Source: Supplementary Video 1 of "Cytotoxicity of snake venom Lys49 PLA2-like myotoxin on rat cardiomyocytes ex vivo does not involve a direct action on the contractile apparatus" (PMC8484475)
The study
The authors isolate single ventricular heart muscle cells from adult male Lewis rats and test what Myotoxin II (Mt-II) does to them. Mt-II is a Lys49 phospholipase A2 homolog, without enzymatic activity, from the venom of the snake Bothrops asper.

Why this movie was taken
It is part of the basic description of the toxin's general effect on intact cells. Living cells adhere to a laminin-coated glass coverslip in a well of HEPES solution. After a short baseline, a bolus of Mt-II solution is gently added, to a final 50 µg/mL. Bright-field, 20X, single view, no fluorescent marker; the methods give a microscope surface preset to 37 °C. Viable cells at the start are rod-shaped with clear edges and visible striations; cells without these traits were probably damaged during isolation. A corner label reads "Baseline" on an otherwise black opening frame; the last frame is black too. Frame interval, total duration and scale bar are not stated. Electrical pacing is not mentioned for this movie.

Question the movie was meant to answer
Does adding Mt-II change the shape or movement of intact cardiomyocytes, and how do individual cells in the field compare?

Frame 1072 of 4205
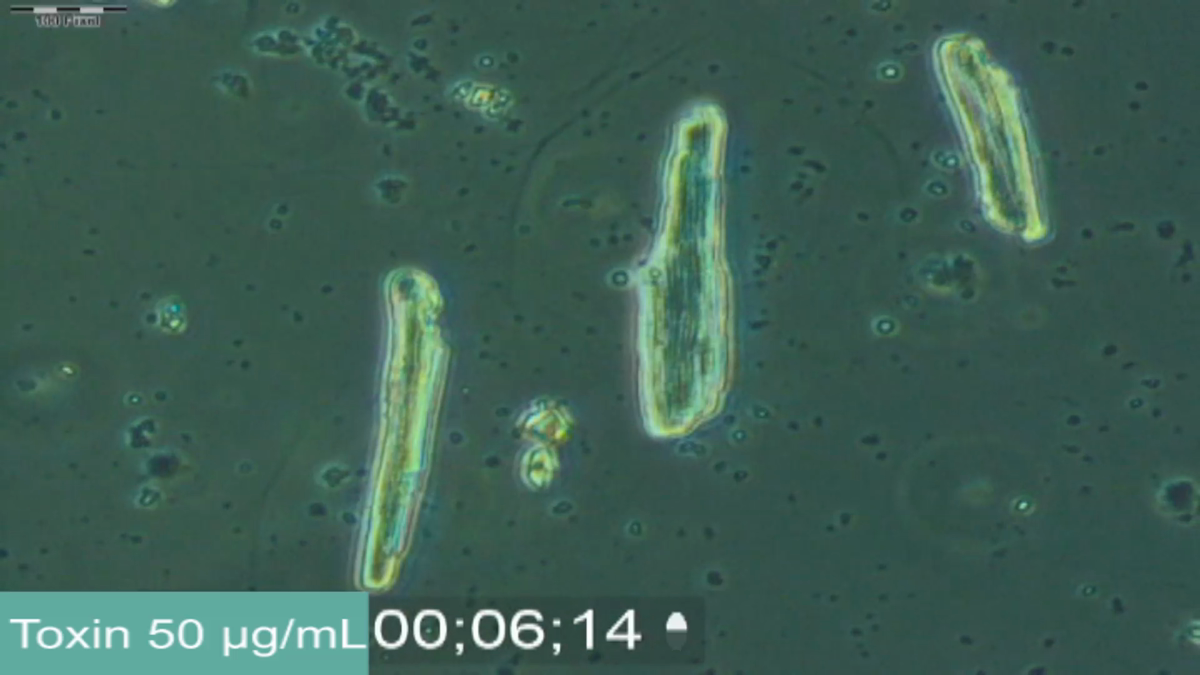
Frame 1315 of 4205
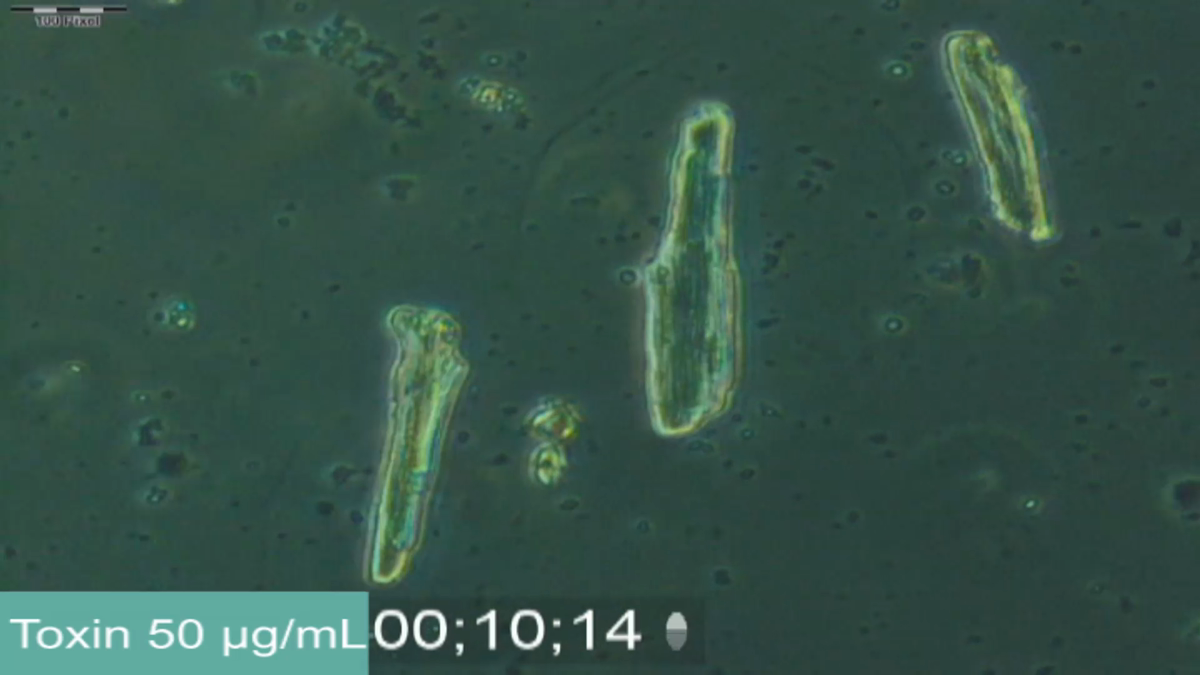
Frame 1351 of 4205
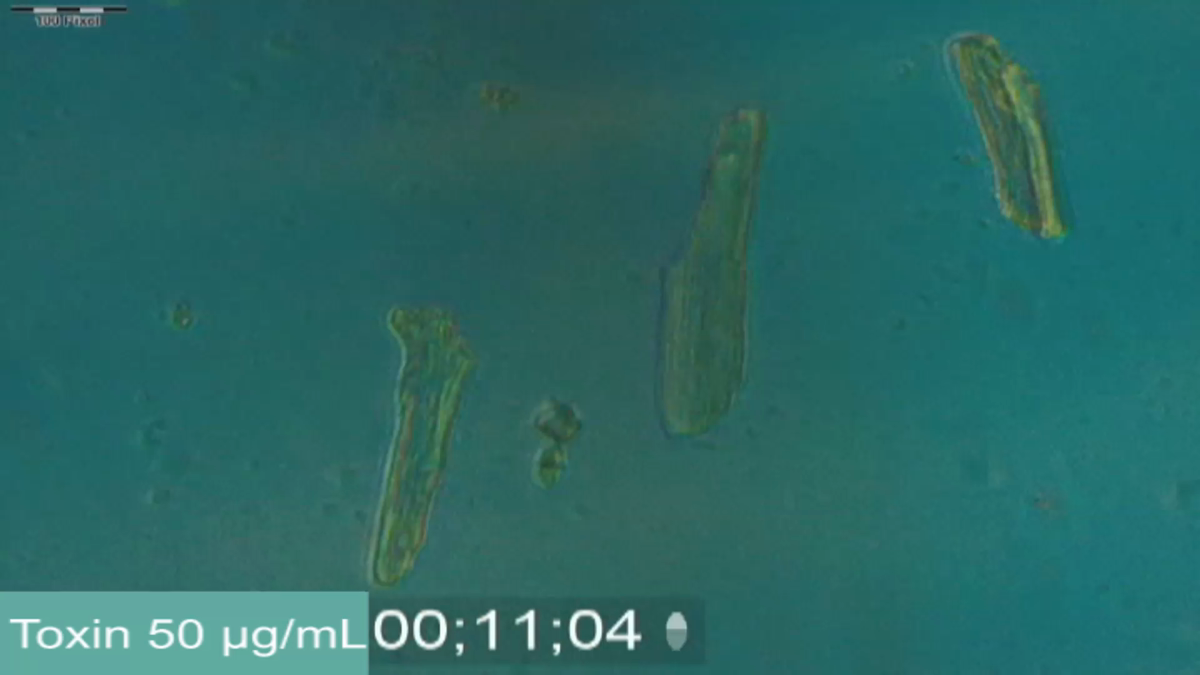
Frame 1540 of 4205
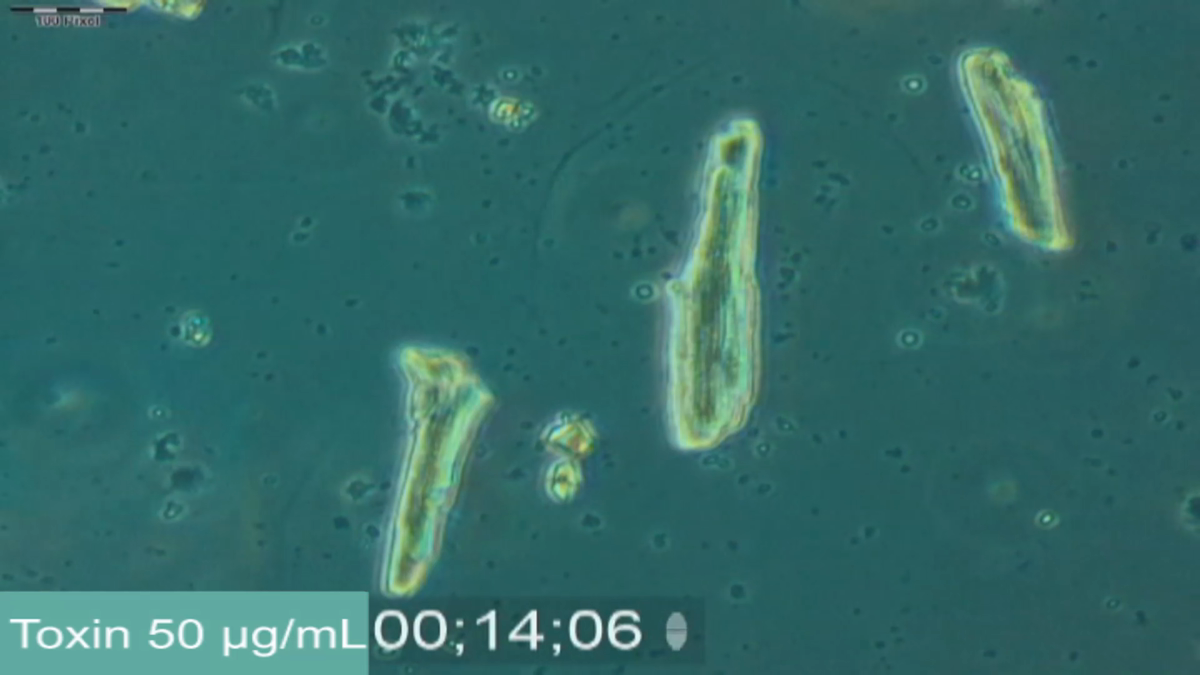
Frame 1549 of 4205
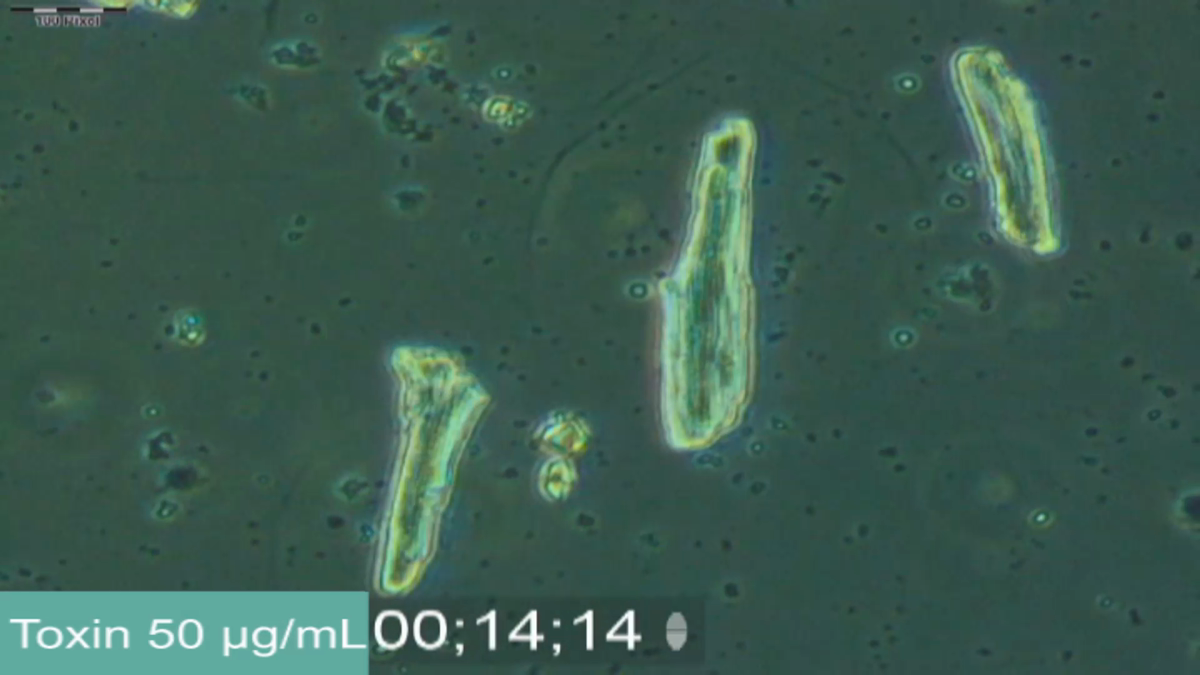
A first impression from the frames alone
Fast rhythmic twitching and irreversible contracture run together, and the wedge still partly relaxes. Seen: the cell twitches three or more times per clock second while its resting length falls to less than half of baseline, and the wedge still shortens and partly re-extends by a few per cent. Known: hypercontracture from calcium overload needs crossbridge force, while rigor from ATP depletion would not allow relengthening; saponin-permeabilised rat hearts show high-frequency waves with oscillatory contraction. Inference: the sarcoplasmic reticulum keeps cycling calcium after much of the myofibril lattice has collapsed, so this is an oscillating, ATP-consuming contracture. A mosaic of locked and cycling sarcomeres in one cell would explain both.

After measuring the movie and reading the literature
Poisoned heart cell keeps twitching while collapsing
In one filmed heart muscle cell exposed to a snake toxin, small repeated shortenings and partial relengthenings continued even after the cell had collapsed to under half its starting length.

Stated first: no test of mechanism could be run here (no calcium, ATP, voltage or drug data), and the positive case is one cell.

Seen. The narrow rod of the first field is still at baseline (jitter 0.03 px). After toxin its length repeatedly falls and partly recovers while resting length drops to about 40% of start. In the last window, as a granular wedge, 17 of 42 steps are relengthening by more than 1 px (median 2%, at most 4% of length), its ends move oppositely (r = -0.77), and it still loses 14.5 px net. The broad neighbour has 0 of 42 such steps, and nearby fragments sit at background motion. So the proposed refutation, late movement shared with fragments, fails. The apparent rate, 3.05-3.75 per clock second, is a lower bound because of sparse sampling; the clock is not shown to be real time. 'Irreversible' holds only for the frames filmed.

Counts against generality. Of two cells filmed close enough through collapse, one oscillates; the cell of Movie 4 collapses in a single sweep (the paper's Fig 6b). Of eight other rounded bodies in Movie 1, none moves above background, though some may have been dead before toxin. Two other rods, the right-hand one and a broad one in the second field, twitch strongly but remain rods while filmed. Twitching is therefore neither shown to be necessary nor sufficient for collapse.

Inferred. Relengthening inside a collapsing cell argues against pure rigor and for active crossbridge cycling, in line with the effect of the myosin inhibitor (Fig 6c, Fig S2). That the sarcoplasmic reticulum drives it is untested. Leaky rat myocytes do show fast calcium waves with oscillatory contraction, but the paper's whole-cell calcium rises smoothly at hypercontraction (Fig 5), and filaments can oscillate at constant calcium. The mosaic of locked and cycling sarcomeres is not resolvable at 20X. Pacing is unlikely: neighbouring rods are not phase-locked.

Novelty. The video legend already names strong twitching and then irreversible hypercontraction. The nearest opened paper reports spontaneous contractions before hypercontracture, and a paced cell twitching until death, under another viper toxin. What is left is a measured persistence of 2-4% relengthening in one collapsed cell. This is real but a modest new case of a known kind. Full-rate video with a calcium dye, comparing SR block and myosin block, would decide.

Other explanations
1. Myofilament oscillation at steady intermediate calcium (SPOC-type), no SR cycling: about 30%. For: known in skinned cells at constant calcium and ionomycin-treated living cells; fits the smooth FURA-2 rise. Against: adult cells did not show SPOC with temperature jumps. The movie cannot separate it from SR waves.
2. Membrane action potentials (triggered beats) in a partly leaky cell: about 10%; plausible early, unlikely in the wedge; no voltage data.
3. Electrical pacing with time-compressed playback: about 3%. Against: still baseline; no pacing in the methods for this assay; right-hand rod uncorrelated with the narrow cell (r -0.12 to 0.08) with slipping phase, and a different apparent peak in the first two windows. In the last window apparent peaks are near each other (3.5 and 3.05).
4. Passive elastic recoil alone: under 5%. It may assist lengthening but not drive repeated shortening.
5. Stage, focus, light or frame-blend artefact: about 2%. Against: still debris and broad cell, still fragments, opposed ends.

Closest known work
Nearest: PMC13705572 (opened passages). Viper PLA2 HDP-2 on isolated rat cardiomyocytes: calcium fluctuations and spontaneous contractions, then 2-3 fold shortening; in a paced cell calcium rose, peaks shrank and it 'twitched for about 5 min until its death'. Same: venom protein, isolated rat cells, twitching then contracture. Differs: enzymatic toxin; no twitching recorded in a collapsed cell in the passages read.
PMC9842683 (opened passages): saponin-leaky perfused rat hearts, fast calcium waves with oscillatory contractions while contraction bands form; bands do not depend on the waves but need crossbridges. Differs: whole heart, detergent, no single-cell length trace.
PMC7687892 (opened passages): sarcomere oscillation not directly tied to calcium, neonatal cells; supports rival 1.
PMC10253216 (search result only): cobra cardiotoxins, calcium and contracture in rat cells.
Left as new: in 1 cell, measured 2-4% relengthening after shortening to about 40%.

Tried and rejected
First segmentation lost the cell; replaced by end-patch tracking with controls and local segmentation. Tracking before frame 1105 was unreliable (low match, jump near 1040) and excluded. True frequency and clock calibration not recoverable; stamps in Movie 2 (about 143 s) do not match its 15-20 min legend, so clocks in these files are not trusted. Shared pacing not supported: no phase lock. Shared late motion rejected. First other-movie map ran out of memory, redone at half size. Tracking of the second-field broad rod: 10 of 25 relengthening steps >1 px, no net shortening (+1.0 px), but one end matched poorly (0.63), so only its motion, not its amplitude, is used.

